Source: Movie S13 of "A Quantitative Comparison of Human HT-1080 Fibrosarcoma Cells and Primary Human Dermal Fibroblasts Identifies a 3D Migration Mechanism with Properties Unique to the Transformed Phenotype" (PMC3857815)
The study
The authors compare migration, shape and adhesion of human tumour cells (mainly HT-1080 fibrosarcoma, also WM239a melanoma) and primary human dermal fibroblasts. Cells are embedded in a synthetic 3D matrix: a poly(ethylene glycol) hydrogel with crosslinks that matrix metalloproteinases can cut and RGD peptides for adhesion.

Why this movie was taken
It follows the adhesion molecule MCAM (CD146/MUC18) in living WM239a human melanoma cells inside the gel (shear modulus 220 Pa, 1000 µM RGD peptide). The cells were transfected with MCAM fused to GFP; no drug treatment is stated. Two stacked panels show the same field: brightfield on top, GFP-MCAM fluorescence (grey, brighter where there is more GFP-MCAM) below. Cells may lie at different depths, so some are out of focus. Frames are 30 min apart, 61 frames, with the printed clock (h:min) running from 00:00 to 30:00. Scale bar 20 µm.

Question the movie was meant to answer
Where is GFP-MCAM in the cells as they move and divide in the gel, and does its distribution change over time?

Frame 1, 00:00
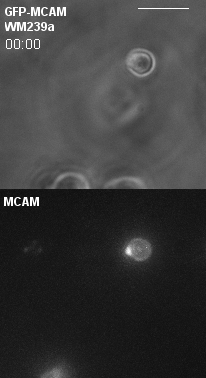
WM239a melanoma cells sit in a soft PEG gel whose fixed RGD peptides give integrins a foothold. To travel, a cell must squeeze through the mesh or cut it with matrix metalloproteinases, while actomyosin drives protrusion and pulls the body along. MCAM is a transmembrane adhesion molecule of the immunoglobulin superfamily that links to the actin cortex. In earlier work on melanoma cells in culture, Wnt5a gathered MCAM with actin and myosin IIB into a polarized structure at the retracting rear. The movie asks whether MCAM polarizes like this in 3D, and whether the pattern survives movement and division.

The in-focus cell is rounded, about 10 µm across, with no resolved protrusions, so it has little visible front-rear shape. Its MCAM is already asymmetric: a weak rim outlines the plasma membrane, while one intense patch sits at one side of the cell edge. The patch may be a cortical cap of clustered MCAM, a folded or blebbed bit of membrane, or a vesicle pool just beneath it; the pinpoint spot over the cell is a camera artefact, not a vesicle. Only movement can show whether the patch marks front or rear. Two other rounded cells lie partly outside the field; strong but blurred MCAM signal appears near only one, consistent with uneven transfection or different depths.

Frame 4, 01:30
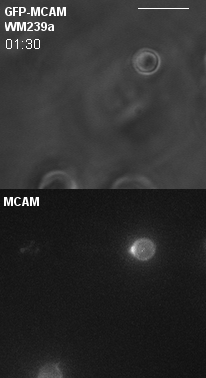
The melanoma cell keeps its MCAM polarized to one side while staying round, so this asymmetry does not require an elongated body. The patch holds the same side throughout the 90 minutes, at first tapering outward like a small tail and then flattening into a broader cap against the edge. That persistence favours a cortical cap or membrane fold held by actomyosin over a passing bleb, though a vesicle pool beneath the membrane remains possible.

The cell shifts about 2 µm, away from the patch. This fits MCAM at the rear, but the step is too small to separate crawling from gel movement or settling.

The neighbour with MCAM signal moves further and now shows a clearer body with a pointed, MCAM-containing projection; its direction of travel relative to that point is still unclear. The other neighbour remains dark, so uneven transfection looks more likely, though its depth may contribute.

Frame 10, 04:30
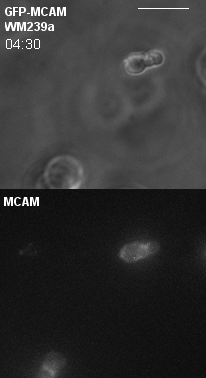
The melanoma cell loses its polarized MCAM and then reverses direction, so the patch is a transient state tied to the way the cell is going. Until 02:30 the cell keeps edging away from the patch, about 2.5–3 µm from its start; the patch contracts to a small spot by then and is gone by 03:00, and the cell now moves back toward the former patch side. MCAM therefore lay at the trailing side while it lasted. It may have been taken up or spread through the membrane, or a fold may have flattened; the rest of the cell does not brighten and the whole-cell signal falls by about a quarter, so spreading alone does not account for it, though a focus change contributes.

Only after the patch is lost does the cell become egg-shaped, and between 04:00 and 04:30 it narrows abruptly into a large and a small lobe, now about 16 µm long, with the former patch side advancing most. MCAM gathers anew near the waist and smaller lobe, perhaps with contractile cortex or overlapping membrane. Unequal lobes suit a cell squeezing or blebbing into the gel, but early cytokinesis remains possible; clean separation would decide less than a nuclear marker would.

The MCAM-positive neighbour moves further into view and develops a bright MCAM band across it, either a membrane fold or a cell–cell contact.

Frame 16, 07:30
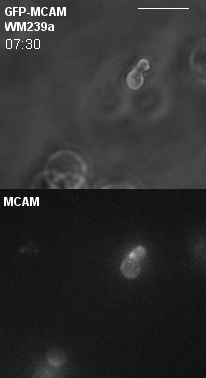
The melanoma cell rebuilds MCAM polarity, this time while it moves. At 05:00 its waist relaxes and MCAM gathers in the smaller lobe and at the opposite tip. By 06:00 MCAM has drawn into one sharp band along the flank of the larger lobe that faces the smaller one, and on into the smaller lobe. The larger lobe then moves away from that flank and lengthens, roughly 5–6 µm over the interval, with the smaller lobe swinging in behind.

MCAM therefore lies at the trailing side, as the early patch did. Contractile actomyosin probably gathers MCAM there and pulls in the rear, though slack, folded membrane seen edge-on could also brighten it. By 07:30 the band has shrunk to a focus at the neck plus a bright smaller lobe, so this second assembly is also transient.

A waist that relaxes, re-forms and leaves unequal, still-joined lobes after three hours makes cytokinesis unlikely; squeezing through a tight spot in the gel fits better.

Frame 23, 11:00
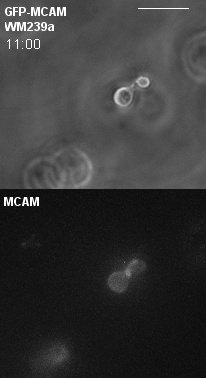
The melanoma cell keeps crawling with its larger lobe in front and the smaller one in tow, and MCAM concentrates in the trailing part a third time. By 08:00 MCAM lines up as a straight band from the neck along one flank of the smaller lobe, sharpest around 09:00. It then weakens, leaving a forked focus at the neck and a faint rim by 11:00. MCAM favours neck and flank, not the extreme rear tip, so contractile cortex probably gathers it where the cell is pinched, although membrane stacked edge-on could look similar.

The larger lobe advances about 8 µm and the smaller nearly 7, while the neck draws out into a thin tether as the lobes round up. They remain visibly joined, so a late cytokinetic bridge is possible again, but the long, reversible history still favours a dragged tail.

The MCAM-positive neighbour now appears as two abutting rounded bodies, favouring a contact there.

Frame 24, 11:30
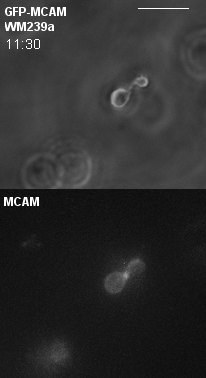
The melanoma cell keeps its front moving while its tail lags, which puts the tether under tension. The larger lobe advances a little over 1 µm and the smaller barely moves, so the lobes' centres separate by about 1 µm, and both now taper toward the tether. A tail held by integrin–RGD adhesions or trapped in the gel mesh would give this shape. The same taper could form if two unequal daughter cells were pulling on a late cytokinetic bridge, and this half hour does not separate the two.

MCAM remains concentrated at the neck, where the forked focus becomes more compact and moves along with the larger lobe instead of staying with the tail. That places it at the lobe's trailing pole and supports a cortical or membrane cluster carried by the moving body, although membrane bunched where the tether joins would also brighten there. The neighbours blur further, so their MCAM cannot be interpreted.

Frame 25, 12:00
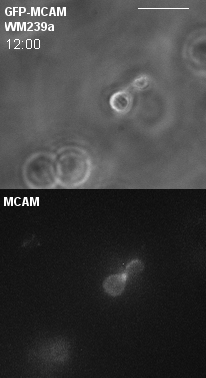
The melanoma cell keeps pulling its body forward against a lagging tail, and the trailing pole stays MCAM-rich. The larger lobe advances another 1–1.5 µm while the smaller one hardly moves. In the MCAM signal the larger lobe tapers to the tether like a teardrop, as expected if tension is drawing out its rear. Its rounder brightfield outline partly reflects a focus change, so it is not good evidence that the cell has relaxed or rounded for mitosis.

MCAM still peaks where the lobe narrows into the tether, and the focus shifts only slightly, less than the lobe's front. The cluster therefore probably sits in contractile cortex or bunched membrane at the junction, held back by the tail. The smaller lobe now shows mainly a faint MCAM rim, so it remains membrane-bounded and joined. A dragged tail and a late cytokinetic bridge both remain possible.

The neighbouring pair is outlined more clearly as two touching round cells, but their MCAM is too blurred to show whether it gathers at the contact.

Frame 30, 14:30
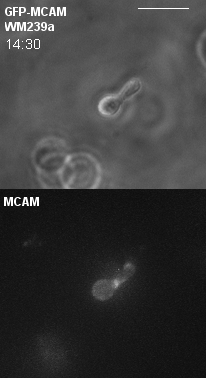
The melanoma cell relaxes the pinch between its lobes and remodels its tail into a continuous stalk, which weakens the late-cytokinesis reading: a midbody bridge should thin toward abscission, not broaden. Sharper focus by 13:00 reveals part of this connection, but it keeps filling out through 14:30 as the round tail lobe lengthens into a rod. Cytoplasm is probably flowing through a yielding constriction while the tail follows the body. The larger lobe shifts about 4 µm and the tail tip about 3–4 µm, while distant debris in the gel stays in place, so the cell is moving through the gel and not with it.

MCAM remains focused where body meets tail. By 14:30 it also extends along one tail flank and brightens near the far tip, while the larger lobe stays comparatively even. This supports rear enrichment in contractile cortex or folded membrane.

The neighbours slide past each other and show extra overlapping outlines, so my earlier two-cell contact is uncertain: they may lie at different depths or include a third cell.

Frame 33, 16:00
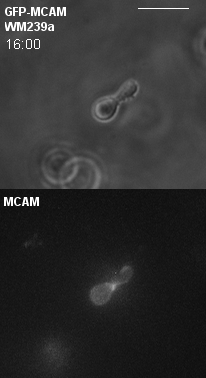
The melanoma cell keeps its body and tail joined and moves them as one unit, by roughly 2 µm, while its rear MCAM pattern holds at the neck. In the MCAM signal the round larger lobe becomes a teardrop, with MCAM brightest where its sides converge on the neck. Tension from the tail, or contractile cortex at the body's rear, would probably give this shape. MCAM near the tail tip weakens modestly but persists as a streak along its edge at 16:00, so the neck is the stronger of two trailing sites and not the only one; membrane crowding there remains possible. The tail's flank becomes scalloped near the neck, perhaps small blebs or membrane buckling as the tail is drawn in. The lobes show no sign of separating.

The distant debris hardly moves, which supports true travel through the gel. The other neighbour slides further across its partner and their outlines overlap, suggesting different depths; a third cell is neither clear nor excluded.

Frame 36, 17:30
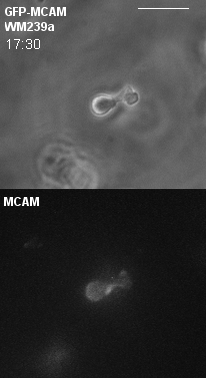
The melanoma cell pinches its body and tail apart again, so the broad stalk of 14:30 was only a temporary relaxation. The connection is still rod-like at 16:30 and narrows at 17:00. By 17:30 the tail has quickly reshaped into a small round lobe beside a separate pointed projection, both still linked to the body by thin, pale strands. Part of the tail probably stays anchored to RGD sites or caught in the mesh while contractile cortex rounds up the rest, although blebbing or tail fragmentation could look similar.

The body advances only about 2 µm and stays a teardrop. MCAM extends from its rear neck as a wedge pointing along the strand, and a weaker spot marks the tail's projection. Rear-neck enrichment therefore survives this remodelling, though bunched membrane is not excluded.

Nothing has separated. Because the neck had broadened before narrowing again, one midbody bridge maturing since the first pinch is unlikely; tail scission or a new furrow here would both fit.

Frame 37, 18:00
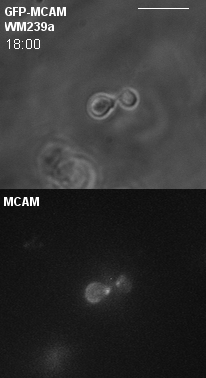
The melanoma cell draws in the tail's pointed projection and tightens the pinch, leaving two rounded lobes that meet at a narrow point. The smaller lobe shifts about 1.5 µm toward the body, which itself moves less than 1 µm, so the tail is catching up. Release of an anchored strand followed by cortical contraction would explain this; a focus change softens the outlines, but MCAM also loses the projection's outer spot.

The MCAM wedge, continuous along the strand at 17:30, is now two unequal foci facing each other across a dark gap of about 2 µm: a strong one at the body's rear neck and a weaker one on the tail's inner side. MCAM probably withdrew to both sides of the constriction with contractile cortex or bunched membrane. This paired pattern suits late cytokinesis, but a tail being pinched off would leave the same pair. The gap does not prove separation, since a thin tether could be too dim to see.

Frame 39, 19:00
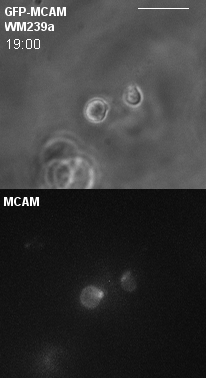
The melanoma cell's two lobes now pull apart in opposite directions, reversing the tail's brief catch-up. Already at 18:30 a narrow gap without a visible tether lies between them; their centres separate by about 1 µm to that point, then by more than 3 µm in the next half hour, leaving a gap of 5–6 µm. A connecting strand probably broke or was severed, releasing tension. This may be two unequal daughters parting, a tail pinched off as a cell fragment, or a strand too thin to resolve. The strongly unequal sizes and the long, reversible pinching do not resemble the division of an HT-1080 cell filmed in this gel, which cleaved into near-equal halves and parted in about two hours, so division is not the better supported reading.

MCAM stays concentrated on the sides that had been joined. The larger body rounds up yet keeps its focus at the pole facing its partner, so this polarity outlasts the visible pinch. In the smaller one, which becomes a teardrop, MCAM spreads along the inner flank toward the taper, probably with remodelling cortex or folded membrane.

The neighbours show a third outline, so an additional cell, or a division among them, cannot be dismissed.

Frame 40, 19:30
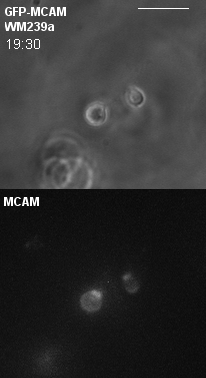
The two melanoma lobes keep moving apart as separate bodies, but more slowly: their centres gain a little over 1 µm, compared with more than 3 µm in the previous half hour. Elastic recoil from a broken strand should finish within minutes, so this continued separation favours active movement by at least one body. It does not show that both are daughters, since a cell fragment without a nucleus can also crawl in this gel, and slow gel relaxation could carry one too.

The larger body keeps MCAM on its trailing side. Its compact focus broadens into a cap and shifts around the edge by roughly 40–50°, so it no longer points straight at the partner but lies roughly opposite the body's new direction. In the smaller one, MCAM draws back from the flank into a knob at the narrow tip, only loosely its trailing side. Contractile cortex may be re-aiming both clusters, although cell rotation or leftover membrane from the old connection could do the same.

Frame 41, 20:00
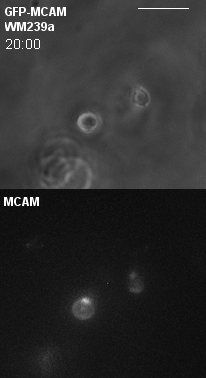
The larger melanoma cell speeds up, so the two bodies now separate as independently moving units. It travels 4–5 µm while the smaller one moves about 2 µm the other way, widening the distance between centres by almost 6 µm, against little over 1 µm in the previous half hour. Recoil or gel relaxation should slow with time, so active migration by the larger cell is more likely. Whether the smaller body is a daughter cell or a motile fragment stays open, since either could crawl away like this.

The larger cell crawls while round, and its MCAM cap tightens into a brighter focus in the rear half, about 30° off the exact rear. Contractile cortex probably compacts it, though cell rotation or better focus could contribute.

The smaller body's MCAM knob is dimmer, set off by a slight waist and roughly sideways to its motion, so it shows no firm trailing polarity; a bleb or remnant of the old connection would also fit.

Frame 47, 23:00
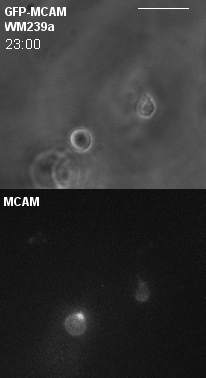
The larger melanoma cell settles into slow, directed migration with MCAM held at its rear. It travels about 7 µm in three hours, roughly 1 µm per half hour, so the burst at 20:00 was not sustained. It stays round with no resolved protrusion. Its MCAM focus moves with it and turns only about 15°, coming to lie almost exactly opposite its path, and the membrane tapers slightly there. Such persistence without a visible pinch or tether favours MCAM held in contractile rear cortex over a passing fold, although actin and myosin are not imaged and a stable membrane remnant remains possible.

The smaller body moves about 4 µm on a diverging course. Its waist and MCAM knob are lost by about 21:00–22:00, leaving a teardrop with a faint, fairly even MCAM signal. The knob was probably drawn in, though defocus may contribute. The taper trails only roughly, so the two bodies share an origin but not the same MCAM polarity.

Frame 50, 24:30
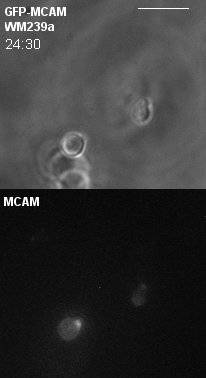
The larger melanoma cell keeps crawling slowly and re-aims its MCAM as its path bends. It travels about 3 µm in 90 minutes, and its MCAM focus turns roughly 30° around the edge, mostly in the last half hour, ending within about 20° of the exact rear. Rear MCAM therefore stays matched to direction over several hours, probably because contractile cortex holds and repositions the cluster, though whole-cell rotation could do the same.

The cell's outline now meets or overlaps a neighbour on its leading side, yet MCAM does not visibly gather there. MCAM can support cell–cell adhesion, so this suggests a rear-cortex role here, unless the cells lie at different depths and do not touch.

The smaller body again shows a faint MCAM spot at its narrow end, on its trailing side, so weak rear polarity may persist. It shifts slowly, nearly 2 µm, while distant debris in the gel moves little, so it is probably crawling.

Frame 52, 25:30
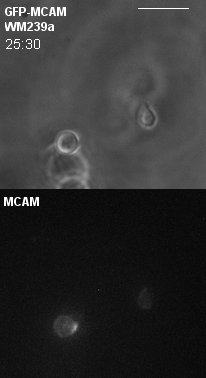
The larger melanoma cell keeps crawling on a bending path and re-aims its MCAM to follow. It barely moves until 25:00, then covers most of its roughly 2 µm in the next half hour, while the MCAM focus swings about 30–35° around the edge and spreads into a short crescent at a tapered pole. The crescent ends within about 30° of the exact rear. Contractile cortex probably gathers MCAM and draws in the rear, but whole-cell rotation remains possible. MCAM still does not accumulate where the outline overlaps the neighbour, although contact is unproven.

The smaller body sharpens into a teardrop and moves over 2 µm, with its narrow end roughly trailing, which supports active migration. Its faint tip spot fades, leaving a weak rim; the larger cell's MCAM also looks dimmer in this frame, so a focus change may hide a weak rear cluster.

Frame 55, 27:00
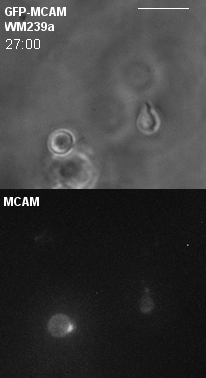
The larger melanoma cell moves away from its MCAM-rich pole and narrows that pole into a short nub, the clearest rear polarity so far. It travels about 2 µm in 90 minutes, in small steps rather than a burst, staying round elsewhere. The crescent of 25:30 draws together at the nub and stays within about 15–20° of the exact rear. Contractile cortex probably gathers both membrane and MCAM there, though membrane crowding at the taper would add brightness. MCAM still does not build up toward the neighbour, whose blurred outline slides along the cell.

The smaller body stretches from about 10 to 13 µm: its rounded side advances while its narrow end stays nearly fixed and draws out into a neck, as if held by RGD adhesions or the mesh. Weak MCAM spots lie along this trailing neck from 26:00 onward, so this body too can carry some MCAM toward its rear.

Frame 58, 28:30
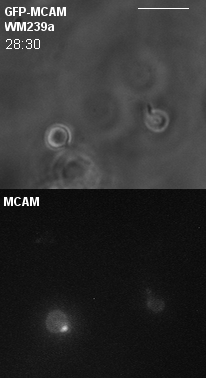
The larger melanoma cell keeps re-aiming its rear MCAM as it moves. It travels about 2 µm in small steps, while the MCAM focus swings about 30° around the edge at an even pace and draws from a short nub into a compact spot, ending roughly 15° or less from the exact rear of the net path. Contractile cortex probably slides or compacts the cluster, but rotation of the whole cell would look the same.

The smaller body swings sideways by about 3.5 µm, then rounds up in the last half hour, leaving the long neck as a short stalk whose tip barely moves. Cortical contraction against a tail still anchored to RGD or mesh would do this. Faint MCAM remains on the stalk.

The larger cell's MCAM now turns partly toward the blurred neighbour, so its earlier absence from that side no longer argues against an adhesion role; the cell's movement away from it still favours a rear-cortex role.

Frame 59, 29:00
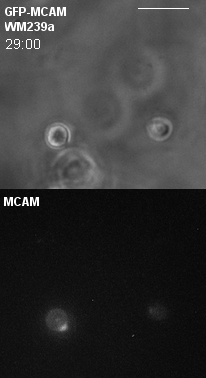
The smaller melanoma cell frees its tail and moves forward about 3.5 µm in half an hour, after 90 minutes in which the tail tip barely moved. Its stalk disappears from both brightfield and MCAM signal, leaving a round cell with a faint MCAM spot at the edge, on the rear half but well off the exact rear. The stalk's adhesions or snag in the mesh probably gave way, letting contractile cortex pull it in and the body advance. Its MCAM-bearing membrane may have folded into that spot. The stalk could instead have broken or tilted out of focus, since the cell's focus also changes.

The larger cell shifts only about 0.6 µm, and its MCAM focus moves with it at nearly the same angle, spreading slightly along the edge. The swing seen up to 28:30 has therefore paused. The dark neighbour's outline comes into sharper view beside this cell, but MCAM does not visibly strengthen there, and contact remains unproven.

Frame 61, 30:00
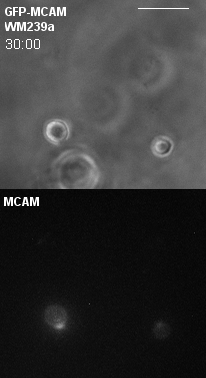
The smaller melanoma body, freed from its tail, moves fast while round: nearly 5 µm by 29:30, then about 2 µm by 30:00. Sustained travel 11 hours after separation shows that it is alive and contractile, but not that it is a daughter cell: in another movie of this study a fragment without a nucleus, split from an HT-1080 cell in the same gel, also kept crawling for hours. Its MCAM looks nearly even at 29:30, then shows a faint spot on the trailing edge, so its rear polarity is weak and intermittent.

The larger cell resumes slow migration, covering under 2 µm. Its MCAM focus swings about 15–20° and broadens into a cap within about 10° of the exact rear. Contractile cortex probably re-aims it, with cell rotation still possible. The cell withdraws from the dark neighbour as it does so, which favours a rear role over adhesion there.

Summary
WM239a melanoma cells move through the RGD-bearing gel largely as round or two-lobed bodies, while MCAM repeatedly gathers into a membrane-associated cluster on a weaker, fairly even rim. At 00:00 a round cell carries such a patch and edges away from it; the patch is gone by 03:00 and the cell reverses direction. The cell then pinches into unequal lobes (04:30), and MCAM reassembles at the trailing flank and neck (06:00–09:00). The neck thins, relaxes into a stalk (14:30) and pinches again (17:30), with MCAM still focused there. At 18:00 two MCAM foci face each other across the constriction, and by 18:30–19:00 the bodies have separated. Both stay motile to 30:00, which shows two living bodies but not two daughters, because a fragment without a nucleus can also crawl in this gel. The larger keeps one strong focus, mostly in its rear half, which shifts around its edge as its path bends. The smaller shows only weak, intermittent rear MCAM and frees a long tail at 29:00. Contractile cortex probably gathers MCAM, but actin and myosin were not imaged.

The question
The movie answers this partly. MCAM's location and its changes are clear: a weak rim all around, plus a cluster that disappears (03:00), re-forms at the trailing flank and neck (06:00–18:00), appears on both sides of the constriction (18:00), and then follows the larger cell's rear. In 20 of the 21 half-hour steps ending 20:00–30:00 that focus lies within about 35° of the exact rear. The early patch fits too: it trailed while it lasted, and the cell reversed once it was lost. So MCAM polarity is dynamic, usually rearward during movement, and unequal between the two bodies. Division is not established: separation is visible, but no nucleus or mitosis is. Folded membrane could mimic enrichment, and essentially one cell and its products were readable.

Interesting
Slow, reversible separation: the lobes stayed joined for more than 13 hours, broadened once, and parted unequally. An HT-1080 cell dividing in the same gel cleaved into near-equal halves that parted in about two hours, whereas another HT-1080 cell there shed a motile fragment without a nucleus. Tail scission therefore fits at least as well as stalled or late division, and I leave the choice open. Imaging labelled histone, tubulin and a midbody marker would decide.

Polarity inherited from the neck: the larger cell's MCAM focus began at the old junction and persisted for 11 hours, whereas the smaller body's faded. The junction might leave a lasting cortical landmark, or just a membrane remnant. Confidence is low to moderate. Photoconverting MCAM at the neck, alongside a membrane dye and midbody marker, would test inheritance against new recruitment.

Re-aiming during rounded migration: the focus swings around the edge as the path bends (24:30–30:00) without resolved protrusions. MCAM-rich cortex might steer the cell, or simply follow turning. The association is fairly secure in this cell; causation is not. Faster 3D imaging with actin and myosin IIB, a marker for cell rotation, and myosin inhibition or MCAM knockdown could separate these.

